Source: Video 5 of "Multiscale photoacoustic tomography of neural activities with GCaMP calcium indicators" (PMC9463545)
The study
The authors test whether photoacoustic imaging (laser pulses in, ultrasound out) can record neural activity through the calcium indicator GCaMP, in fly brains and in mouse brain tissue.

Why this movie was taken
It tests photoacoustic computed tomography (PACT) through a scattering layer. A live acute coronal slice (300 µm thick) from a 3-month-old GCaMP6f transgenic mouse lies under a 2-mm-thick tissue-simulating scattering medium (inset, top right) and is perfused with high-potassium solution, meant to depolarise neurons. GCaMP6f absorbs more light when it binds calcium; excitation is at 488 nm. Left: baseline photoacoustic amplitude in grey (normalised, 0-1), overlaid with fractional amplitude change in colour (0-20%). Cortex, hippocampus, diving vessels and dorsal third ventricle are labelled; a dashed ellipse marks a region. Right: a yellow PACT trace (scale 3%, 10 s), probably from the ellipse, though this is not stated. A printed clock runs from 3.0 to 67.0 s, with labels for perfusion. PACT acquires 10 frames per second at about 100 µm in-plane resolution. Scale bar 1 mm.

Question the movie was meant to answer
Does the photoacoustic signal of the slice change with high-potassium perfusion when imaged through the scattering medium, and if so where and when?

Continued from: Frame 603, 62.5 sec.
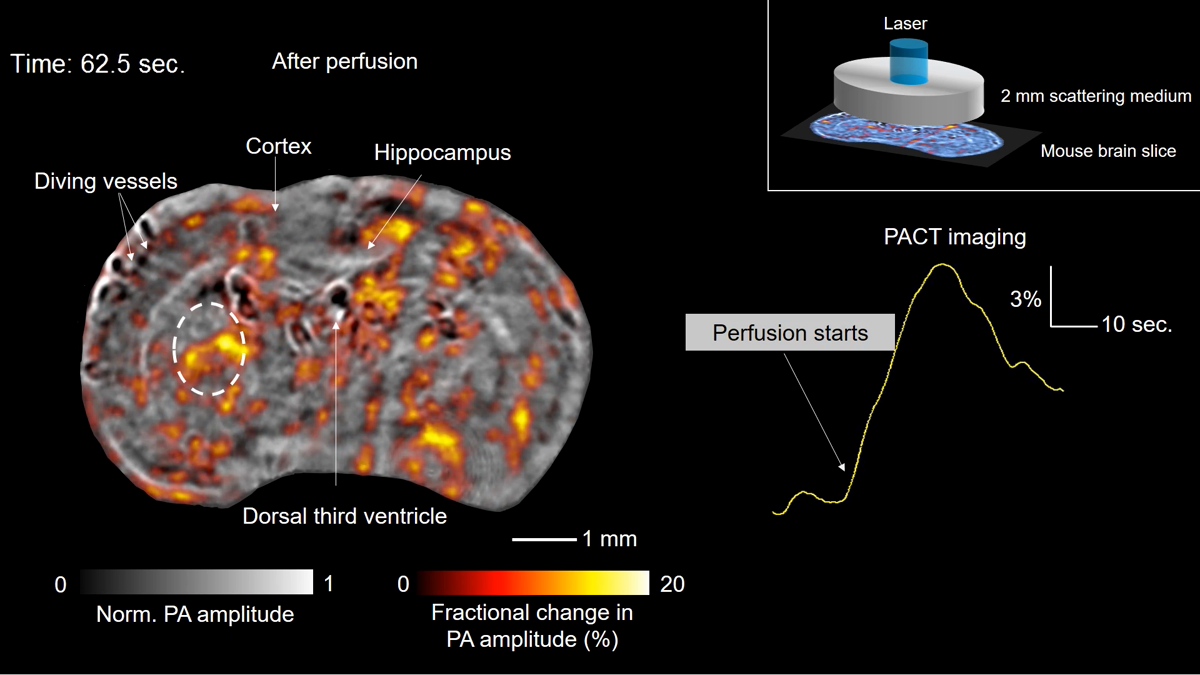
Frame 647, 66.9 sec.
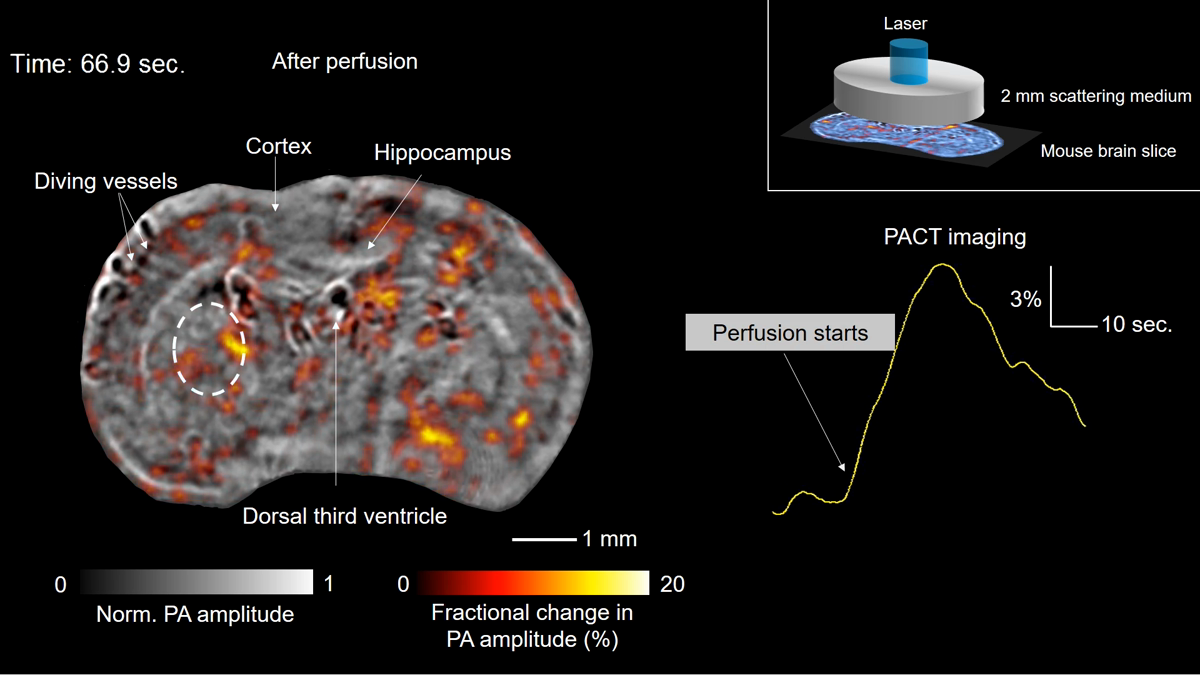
The slice is probably clearing its calcium load again, so the stall reported at 62.5 s was only a pause. The trace falls about 1.7% in 4.4 s, beyond the 1% unstimulated wander, to under 4% above its level at perfusion onset. As potassium washes out, neurons should repolarise and close calcium channels while pumps and exchangers remove what remains.

The map does not show the same course. In the ellipse, the joined band splits by 64.7 s, but its total signal holds until about 65 s, while the trace is already falling. The ventrolateral patch then fades, and the medial core narrows to about a third of its strong area and drops to about 16%. Cortex, the opposite hippocampal band and ventral tissue fade in the same last two seconds, by similar amounts. The ellipse therefore follows the trace no better than the rest of the slice here, and this fade could be another baseline dip.

About two-thirds of the nearly 12% rise has reversed, as expected of a potassium-driven calcium response rather than lasting injury. Movement, reversible swelling and drift remain possible without a control slice.

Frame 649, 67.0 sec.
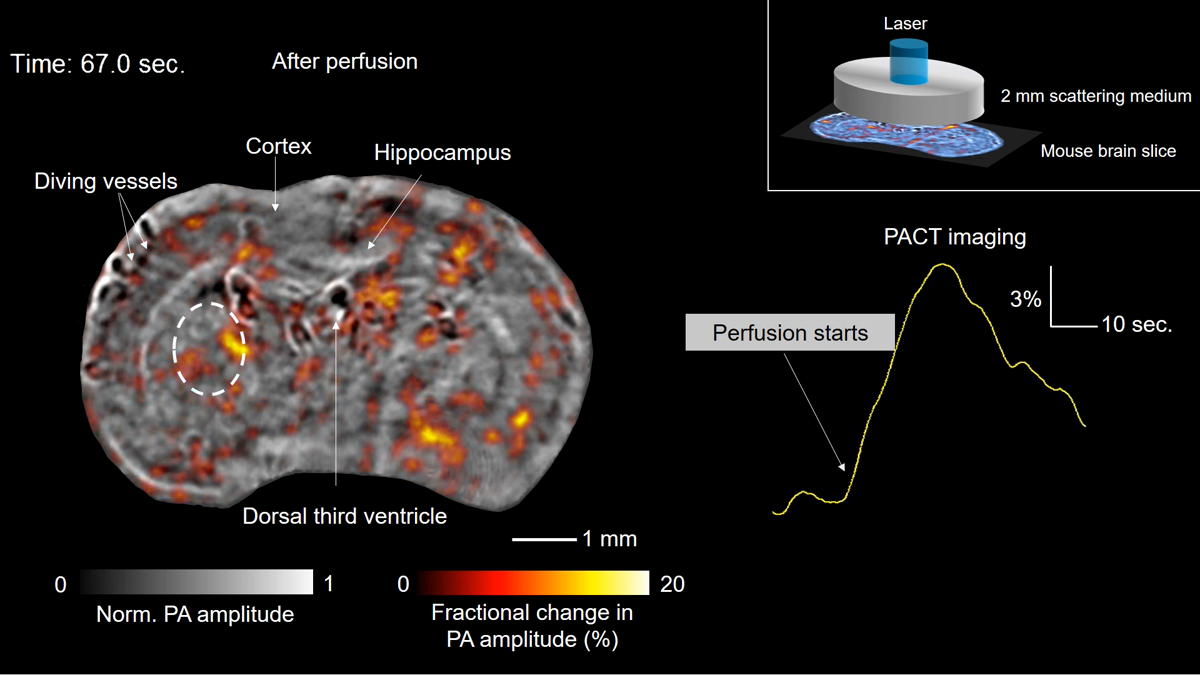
The slice has not visibly changed in this last 0.1 s. That is expected, because GCaMP6f takes longer than this to release calcium and potassium washout takes many seconds. The movie therefore ends with recovery incomplete: the trace remains just under 4% above its level at perfusion onset, probably because residual potassium still holds some neurons partly depolarised, though drift could contribute.

The ellipse's medial core is still about 16%, down only slightly from about 18% at the response's peak, although the trace has lost about two-thirds of its rise. Its cells may clear calcium slowly, but my earlier choice of this core as the best candidate for a potassium response now looks weaker, since it was also active before potassium, and the weakening in the last seconds was shared with the whole slice. If the trace comes from the ellipse, its rise and fall probably reflect mainly the weaker ventral and lateral patches. The timed, largely reversible regional response supports calcium detection through the scattering layer; individual patches, and the pulses shared by the whole map, are less trustworthy.

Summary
The slice keeps neurons, glia and local synapses alive without circulation. High external potassium should depolarise neurons and open voltage-gated calcium channels. Calcium-bound GCaMP6f then absorbs more 488-nm light and emits stronger ultrasound, pooled over many cells per resolvable spot.

Before perfusion (3.0–18.2 s), the trace wandered by only about 1%, although individual patches changed by 10–15% and half the slice briefly showed visible change near 5 s. The trace turned upward near 17.4 s, about a second before perfusion was labelled at 18.4 s. It gained about 6% by 26.5 s and nearly 12% at its peak near 38 s. The map responded later: the ellipse's medial core returned at 21–24 s, and cortex, hippocampal surroundings and ventral tissue became widely active only after 26.5 s. The ellipse's ventral half filled in by 36.4 s. No front crossed the slice, which favours bath-wide potassium delivery over one spreading wave.

The trace then declined while perfusion was still labelled, suggesting that calcium removal had begun to exceed entry. It continued falling, with pauses, after perfusion ended near 48 s. By 67.0 s about two-thirds of the rise had reversed, so recovery was incomplete.

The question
Yes: the slice's photoacoustic signal changes with high-potassium perfusion through the scattering medium, but the movie answers only partly. When is clear to within a few seconds: the trace leaves baseline at 17–19 s, peaks near 38 s and is still about 4% above its level at perfusion onset at 67.0 s. Its start before the label suggests smoothing or an imprecise label. The paper's fluorescence movie of a GCaMP6f slice has a similar course, rising about 3 s after its perfusion label and peaking about 19 s after it, which supports calcium as the cause. Where is less certain. The frames at 26.5 and 36.4 s show gains in the ellipse, cortex, hippocampal region and ventral tissue, and those at 50.3 and 67.0 s show uneven fading. Many patches fluctuated without potassium, changes below about 4% are not displayed, and the trace's source is not stated. Without a control perfusion or an indicator-free slice, swelling, movement and drift remain possible contributors.

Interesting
First, the regional signal peaked near 38 s, about 10 s before perfusion was labelled as over. The fluorescence movie also declines, by more than half, under its perfusion label, so the decline is probably not a photoacoustic artefact. Cultured neurons usually keep calcium raised throughout high-potassium treatment [PMC7711227], so falling bath potassium is as likely as calcium-channel inactivation, calcium pumping or bleaching. I am fairly sure of the decline but unsure of its cause. Measuring potassium in the slice and blocking calcium channels or extrusion would separate these.

Second, the map pulses as a whole. It peaks near 30, 38, 43, 51, 55 and 64 s, and the hemispheres move almost in step. In most pulses, moderately and strongly active sites shift by similar amounts, about 1–2.5 percentage points, and the trace barely follows. Synchronous network activity is possible, but a shared fluctuation in laser energy or baseline fits equal shifts better. I am fairly sure of the pattern and moderately sure it is not neural. Recording laser energy and a calcium-insensitive absorber beside the slice would test it.

Third, the ellipse's medial core was active before potassium, reached about 18% during perfusion and was still about 16% at 67.0 s. It could be a cell group with spontaneous activity or slow calcium clearance, but a noise-prone site is as likely. Repeating with tetrodotoxin, calcium-free solution and an indicator-free slice would distinguish them.

